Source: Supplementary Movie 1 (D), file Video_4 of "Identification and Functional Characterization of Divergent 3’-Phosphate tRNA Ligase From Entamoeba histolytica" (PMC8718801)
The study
The authors examine two RtcB proteins (EhRtcB1 and EhRtcB2), relatives of the RNA ligase that joins tRNA halves after intron removal, in the protozoan parasite Entamoeba histolytica. They test ligase activity, gene silencing, growth and where each protein sits in the cell.

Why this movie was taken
It is part of the localization work. Live, unfixed trophozoites (strain HM-1:IMSS cl6) ectopically express EhRtcB2 with GFP fused to its amino terminus. Green is GFP-EhRtcB2; blue is taken to be Hoechst, which stains nuclear DNA, as in the paper's matching still images; grey is differential interference contrast (DIC). Single merged panel, LSM 780 confocal, high magnification, 20 frames; the time interval is not stated. Scale bar 5 µm.

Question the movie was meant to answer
Where in the living trophozoite is GFP-EhRtcB2 found, and does its distribution change as the cell moves?

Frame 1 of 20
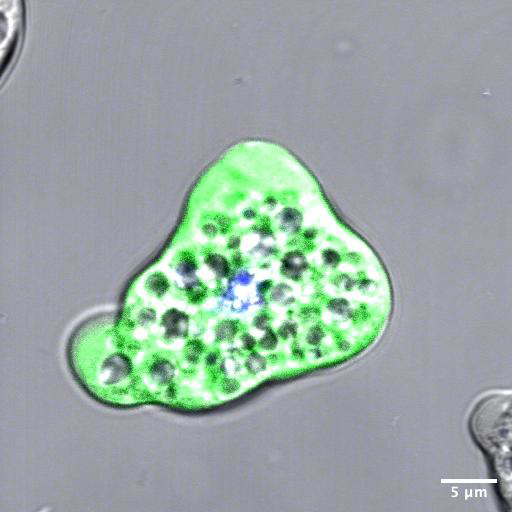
The parasite is a single motile *Entamoeba histolytica* trophozoite, whose actomyosin cortex squeezes fluid cytoplasm into broad pseudopods while a crowded endocytic system takes in food. RtcB-type ligases join tRNA halves after intron removal, so where EhRtcB2 sits limits which RNAs it could meet. The movie asks whether the tagged protein stays in one compartment as the cell changes shape.

At the outset GFP-EhRtcB2 behaves like a soluble cytosolic protein: it fills the cytoplasm between organelles and is largely kept out of the many round vacuoles, probably endosomes and phagosomes. It also floods the broad, organelle-free lobe at one end and a smaller rounded lobe at the opposite corner, which holds a large vacuole and keeps a thin GFP-free rim. These look like a hyaline pseudopod and a bleb-like protrusion or trailing end, but one frame cannot show which way the cell is going.

Nuclear DNA forms an irregular central patch. Where the display is not saturated, GFP over it reads about 40% of the cytoplasmic level, so the protein is partly depleted there; cytosol above or below the nucleus may supply the rest. Neighbouring trophozoites show no GFP above background, so expression varies between cells. Because the protein is overexpressed and tagged, the native enzyme could be distributed differently.

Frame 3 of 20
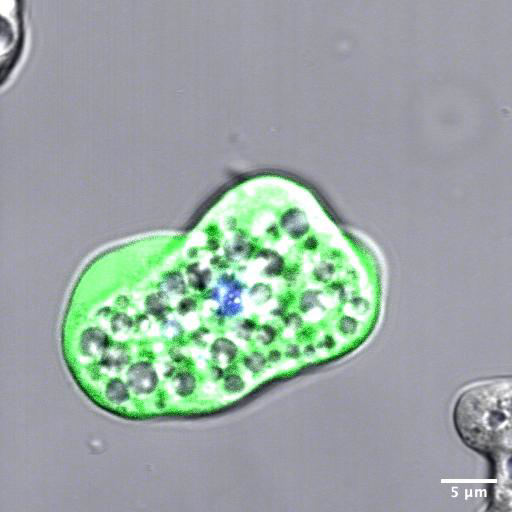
The trophozoite is shifting its outgrowth from one lobe to another. The small corner lobe has widened into a broad front and vacuoles have streamed into it, while the opposite lobe has sunk by about 3 µm and organelles now sit closer to its tip. That broad clear lobe is therefore retracting over this interval.

By frame 3 a clear, vacuole-free cap bulges from the flank of the growing lobe, and a smaller one from the far shoulder. The sharp line under each continues the neighbouring cell edge, as expected of a bleb: membrane lifts off the actin cortex and cytosol rushes in. On uncoated glass, *E. histolytica* is known to move with blebs and pseudopods filled by internal pressure gradients (PMC11302856), but actin is not labelled here.

GFP-EhRtcB2 already reaches throughout both caps, so much of it is mobile in the cytosol; the signal there is partly saturated, so small differences in level would not show. The nucleus has shifted by a little over 1 µm toward the growing lobe. GFP over its DNA patch reads about half the cytoplasmic level, a partial depletion that out-of-focus cytosol could be masking.

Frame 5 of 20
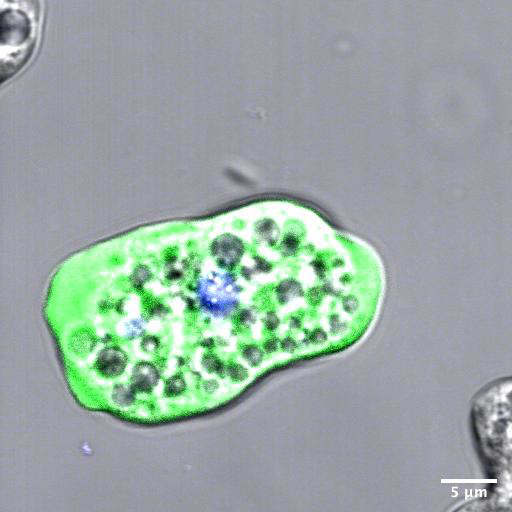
The trophozoite turns its flank bleb into working cytoplasm, but the front it feeds soon stalls. In frame 4 the growing lobe has moved forward by about 2 µm, the clear cap is larger and the sharp line beneath it has mostly broken up. By frame 5 granules and small vacuoles have entered the cap's base, leaving clear cytosol mainly at the tip, and the front has stopped advancing. This fits disassembly of the old cortex while new actin probably forms under the bleb membrane and stiffens it. The tip is now angular, with a small clear wedge at its lower corner, possibly another bleb starting. The upper hump keeps flattening, by about 2 µm in frame 4, and its contraction may help push fluid forward.

GFP-EhRtcB2 stays diffuse throughout, with no enrichment visible at the edge, though saturation in the clear tip could hide a modest one. The DNA patch looks larger and rounder, probably from refocusing, and GFP over it falls to about a third of the cytoplasmic level, strengthening the case for low nuclear signal.

A smaller, weaker Hoechst-positive body travels with the growing lobe; it could be ingested DNA or an out-of-focus second nucleus.

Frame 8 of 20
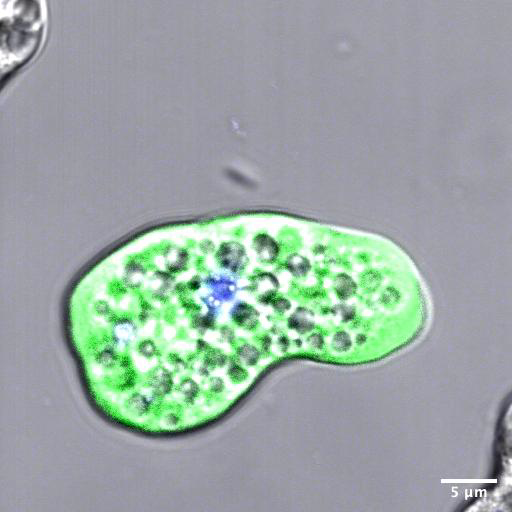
The trophozoite has reversed its polarity: the end that was giving way now leads, and the formerly growing lobe is being drawn in. A clear cap at the new front starts as a narrow rim in frame 6, balloons in frame 7, and by frame 8 has taken in vacuoles and advanced about 4 µm. The opposite margin pulls in by roughly 2 µm, its clear cytosol shrinks and the suspected corner bleb rounds off. Contraction there probably pushes fluid forward into the new bleb, though the cell body also bulges and a waist deepens.

GFP-EhRtcB2 floods the new cap as it did the old ones, supporting a freely mobile cytosolic pool. The thin GFP-free rim at the advancing edge could be membrane moving between channel scans, or too thin or out of focus to give signal, so it need not mean exclusion.

The DNA patch barely moves as cytoplasm streams past. The bright spots over it are highlights in the DIC image; between them GFP stays at about a third of the cytoplasmic level, so the nucleus holds less tagged protein than the cytosol around it. The smaller Hoechst-positive body stays in the retracting lobe.

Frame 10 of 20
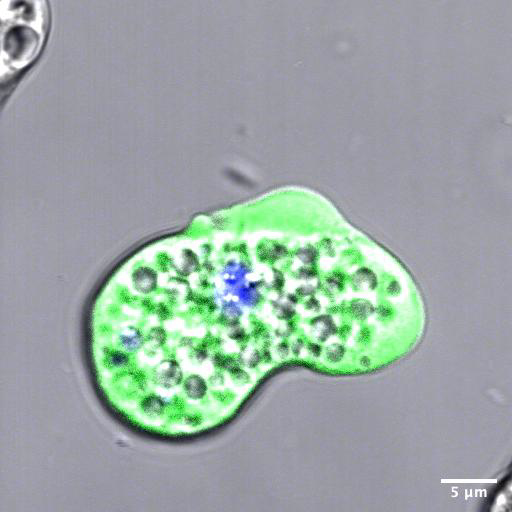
The trophozoite opens a third outlet for its internal pressure, on the flank beside the nucleus, while the front from frame 8 stalls. In frame 9 membrane lifts there as a sliver; by frame 10 it is a clear cap roughly 14 µm wide that rises about 2.5 µm beyond the old margin, with a small knob, probably a secondary bleb, at its edge. Vacuoles remain packed below the sharp boundary that continues the old cell edge, as if a still-intact cortex sieves organelles but passes cytosol. The opposite end pulls in about 2 µm, which may help supply the fluid.

GFP-EhRtcB2 floods the cap before organelles enter, so this pool is not tied to vacuoles. The stalled front has lost its GFP-free rim, favouring membrane motion over exclusion.

GFP over the DNA patch drops to about a quarter of the cytoplasmic level, as low as in the darkest vacuoles, so the nucleus is clearly depleted. The small Hoechst-positive body now coincides with a vacuole-like profile, and in frame 9 another faint one lies deeper in the same end. Several such bodies favour ingested DNA or lysosomal signal over a second nucleus.

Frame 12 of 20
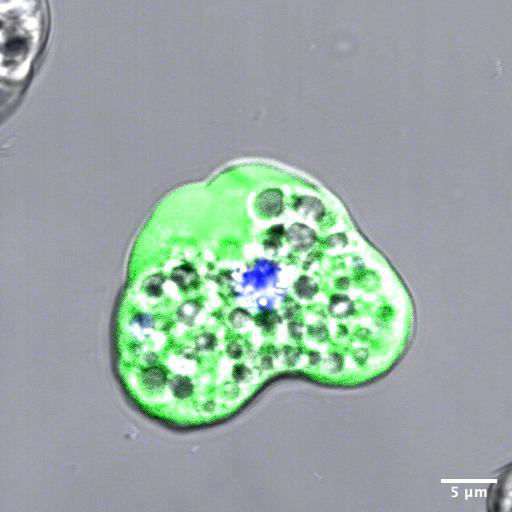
The trophozoite shifts its outflow to the flank outlet, turning that bleb into its main front while both older ends give up ground. In frame 11 a large vacuole sits inside the cap and others crowd in beside it, so the boundary that had held organelles back has opened, probably as the old cortex is dismantled. By frame 12 several vacuoles are near the crest, which has risen about 2 µm. The adjoining shoulder has swollen by about 3 µm into a second broad, clear lobe separated from the crest by a notch, suggesting a fresh bleb beside the maturing one. The far end draws in about 2 µm and the stalled former front about 1 µm, a likely source of the displaced fluid.

GFP-EhRtcB2 floods the new lobe, and a thin GFP-free rim reappears over the advancing crest, as expected if membrane moves between channel scans.

The DNA patch shifts about 2 µm away from the retracting end. Between its bright DIC highlights GFP is now only about one seventh of the cytoplasmic level, so the nucleus largely excludes the tagged protein. The small Hoechst-positive body moves inward with that end.

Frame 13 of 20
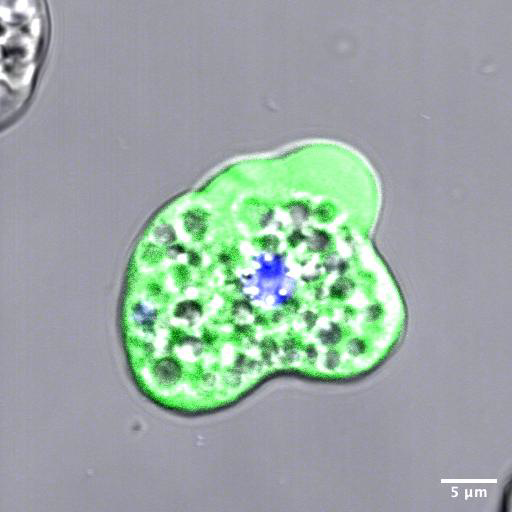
The trophozoite keeps its front on the same side but steers it with another bleb, which bursts from the crest's far flank, the side facing the stalled former front. Within one frame a smooth clear cap about 8-9 µm across swells roughly 4 µm beyond the old margin. Its sharp neck suggests membrane lifting from a local weak spot in the cortex. Vacuoles stop near the old cell edge there, consistent with a cortical remnant holding them back, though the fluid may simply have outrun them. The shoulder lobe that was clear in frame 12 now contains several vacuoles, so it is maturing as the new bleb opens. The far end draws in by about 1 µm and probably helps supply the fluid.

GFP-EhRtcB2 floods the cap in its first visible frame, again as a mobile cytosolic pool would. The DNA patch barely moves while the cytoplasm rearranges. GFP over it is about one eighth of the cytoplasmic level, so the protein that races into the bleb does not fill the nucleus.

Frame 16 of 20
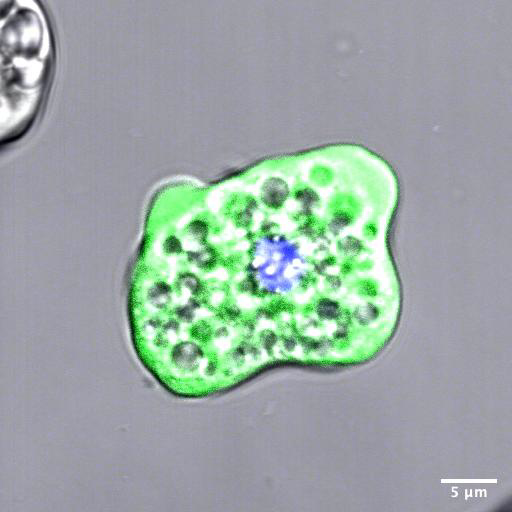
The trophozoite now divides its outflow: it consolidates the frame 13 bleb, then opens another at the opposite corner of the same front. A vacuole enters the older bleb by frame 14 and others follow, leaving clear cytosol mainly at its tip, while the notch beside it flattens. The barrier there has therefore opened, probably by cortex breakdown, and its outward advance stops after about 2 µm more.

In frame 15 a new cap lifts over a faint line continuing the old cell edge, like a fresh cortical remnant. By frame 16 it is broader, about 5 µm across, and still vacuole-free. The far end and the rear margin draw in by roughly 1-2 µm, probably supplying fluid.

GFP-EhRtcB2 fills this cap too, behind a GFP-free rim. In the older bleb and beside it, two or three vacuole outlines carry GFP near the cytosolic level, probably because those vacuoles lie above or below the optical section; cytosol taken up into them is less likely but not excluded. The DNA patch shifts about 1.5 µm toward the front, and GFP over it stays at about one sixth of the cytoplasmic level, so nuclear depletion holds. The small Hoechst-positive body fades by frame 15, most likely leaving focus.

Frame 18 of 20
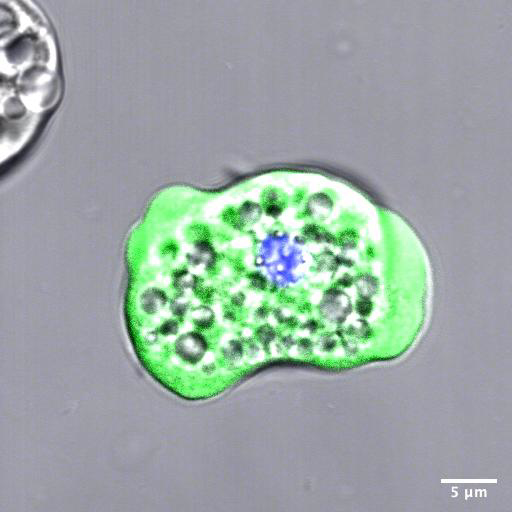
The trophozoite revives the former front that had stalled after frame 8 and gives up the frame 13 lobe. In frame 17 a clear cap about 7 µm wide swells a little over 2 µm beyond the old margin. By frame 18 its base has spread to about 13 µm with little added height, as if membrane peels sideways off the cortex. Vacuoles stop at a sharp boundary along the old edge, again consistent with a cortical sieve. The frame 13 lobe sinks by 2-3 µm while the far end holds still, so that lobe is the likelier fluid source. The frame 15 bleb, with a small bulge beside it in frame 17, stops advancing.

GFP-EhRtcB2 fills the new cap at once; the darker strip at its base is probably DIC shading. The GFP-free rim moves to this edge and leaves the stalled bleb. The DNA patch barely moves, and GFP over it is again only about one sixth of the cytoplasmic level. The fluid that opens and closes these outlets therefore carries the tagged protein around the nucleus without filling it.

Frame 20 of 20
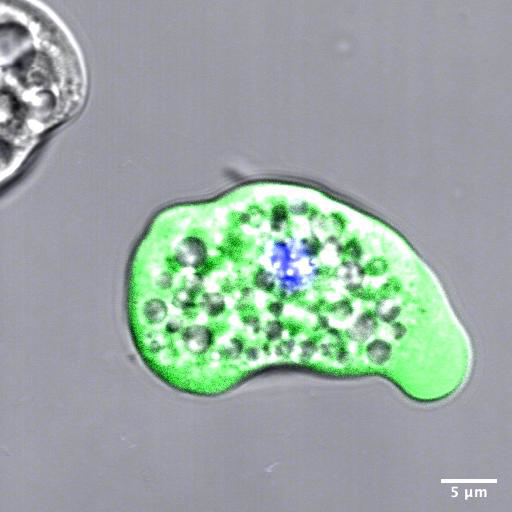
The trophozoite turns the revived front into a real pseudopod and bends it toward the side opposite the nucleus. In frame 19 the sharp boundary holding back vacuoles is fading, and a GFP-free bulge about 4 µm wide appears at the cap's tip. By frame 20 the boundary is gone, granules and vacuoles have entered the base, and a clear lobe roughly 6 µm wide extends about 5 µm beyond the old edge. The lobe does not grow from the bulge: its tip lies about 8 µm away, toward the concave margin. This fits cortex breakdown followed by fresh blebbing at a neighbouring site. The frame 15 bleb and the upper margin sink by 1-1.5 µm and probably supply fluid; the far end hardly moves.

GFP-EhRtcB2 floods the new lobe. The bulge's membrane hardly moves in frame 20, yet GFP now reaches close to it, so its emptiness was temporary: cytosol or the GFP scan lagged the membrane, or the bulge was at first too thin to give signal. Through every change of front, the tagged protein stays diffuse in the cytoplasm and follows the fluid. The DNA patch shifts about 1 µm toward the lobe, and GFP over it remains about one fifth of the cytoplasmic level.

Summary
The trophozoite moves by steering internal pressure between competing outlets. Clear blebs swell from the margin, vacuoles stay behind a sharp boundary, and organelles enter as that boundary opens. Cortex contraction and breakdown probably drive this cycle, but actin and myosin are unlabelled.

In frames 1-5 the cell shifts outgrowth from its broad lobe to a corner lobe and its flank bleb, which stalls by frame 5. It reverses by frame 8, then that front stalls as a cap opens beside the nucleus (frames 9-10) and fills with vacuoles (11-12). Further blebs form in frames 13 and 15. The stalled front revives in frame 17 and extends a clear pseudopod by frame 20, while other margins sink. After all these turns the nucleus has moved only about 5 µm net, so the cell mostly redirects itself rather than migrating steadily. GFP-EhRtcB2 enters each new lobe with the fluid. The frame interval is unknown, so speeds cannot be given.

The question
The movie largely answers this. GFP-EhRtcB2 is diffuse in the cytoplasm, largely absent from vacuoles and depleted from the nucleus. Between the bright DIC highlights, GFP over the DNA falls from about 40-50% of the cytoplasmic level in frames 1 and 3, when the nucleus seems poorly focused, to about 12-20% in frames 12-20. Such a low reading is meaningful: in a companion movie, taken from the file order to show GFP-EhRtcB1, the nucleus carries strong GFP and the cytoplasm little. Other cells in the low-magnification movie taken to show EhRtcB2 vary, often with dimmer nuclei. Human RtcB works in both compartments (PMC10630183); EhRtcB2 may mainly meet cytoplasmic RNAs.

The cytosol carries the protein into every new protrusion, and no move between compartments is visible. The clear lobes are partly saturated, so modest enrichment at a front could be missed, as could a small organelle-bound or nuclear pool. A few vacuole outlines with GFP (frames 14-17) probably lie outside the optical section. This is one overexpressing cell without a GFP-only control; the tag's size could itself limit nuclear entry, and native EhRtcB2 may differ.

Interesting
First, organelles lag behind cytosol in new blebs (frames 3-5, 10-12, 17-20). An old cortex may act as a sieve until it breaks down; in *Dictyostelium*, blebs leave such an actin remnant, which is then degraded (PMC5532237). I am moderately sure; fluid outrunning vacuoles is the alternative. Imaging an F-actin reporter with a membrane marker, with and without an actin or myosin inhibitor, would test it.

Second, the margin on the side away from the nucleus keeps a concavity (frames 5, 12, 16, 20) and never opens a front, while lobes on either side change. Chemotaxing *Dictyostelium* tends to bleb from concave regions, though not beside its uropod (PMC5532237), so a quiet concave edge suggests a stiffer, more contractile cortex or an adhesion site. I am unsure; one cell could do this by chance. Myosin II imaging, interference reflection microscopy and local laser ablation of the cortex would help.

Third, a small Hoechst-positive body travels with one end (frames 4-14), later matching a vacuole-like profile. Other faint Hoechst-tinted profiles appear in frames 1-2 and 9-10. Ingested DNA or lysosomal dye is therefore likelier than a second nucleus, with moderate confidence. Z-stacks with a nuclear-envelope marker, a lysosomal dye and DNA-labelled prey would distinguish these.

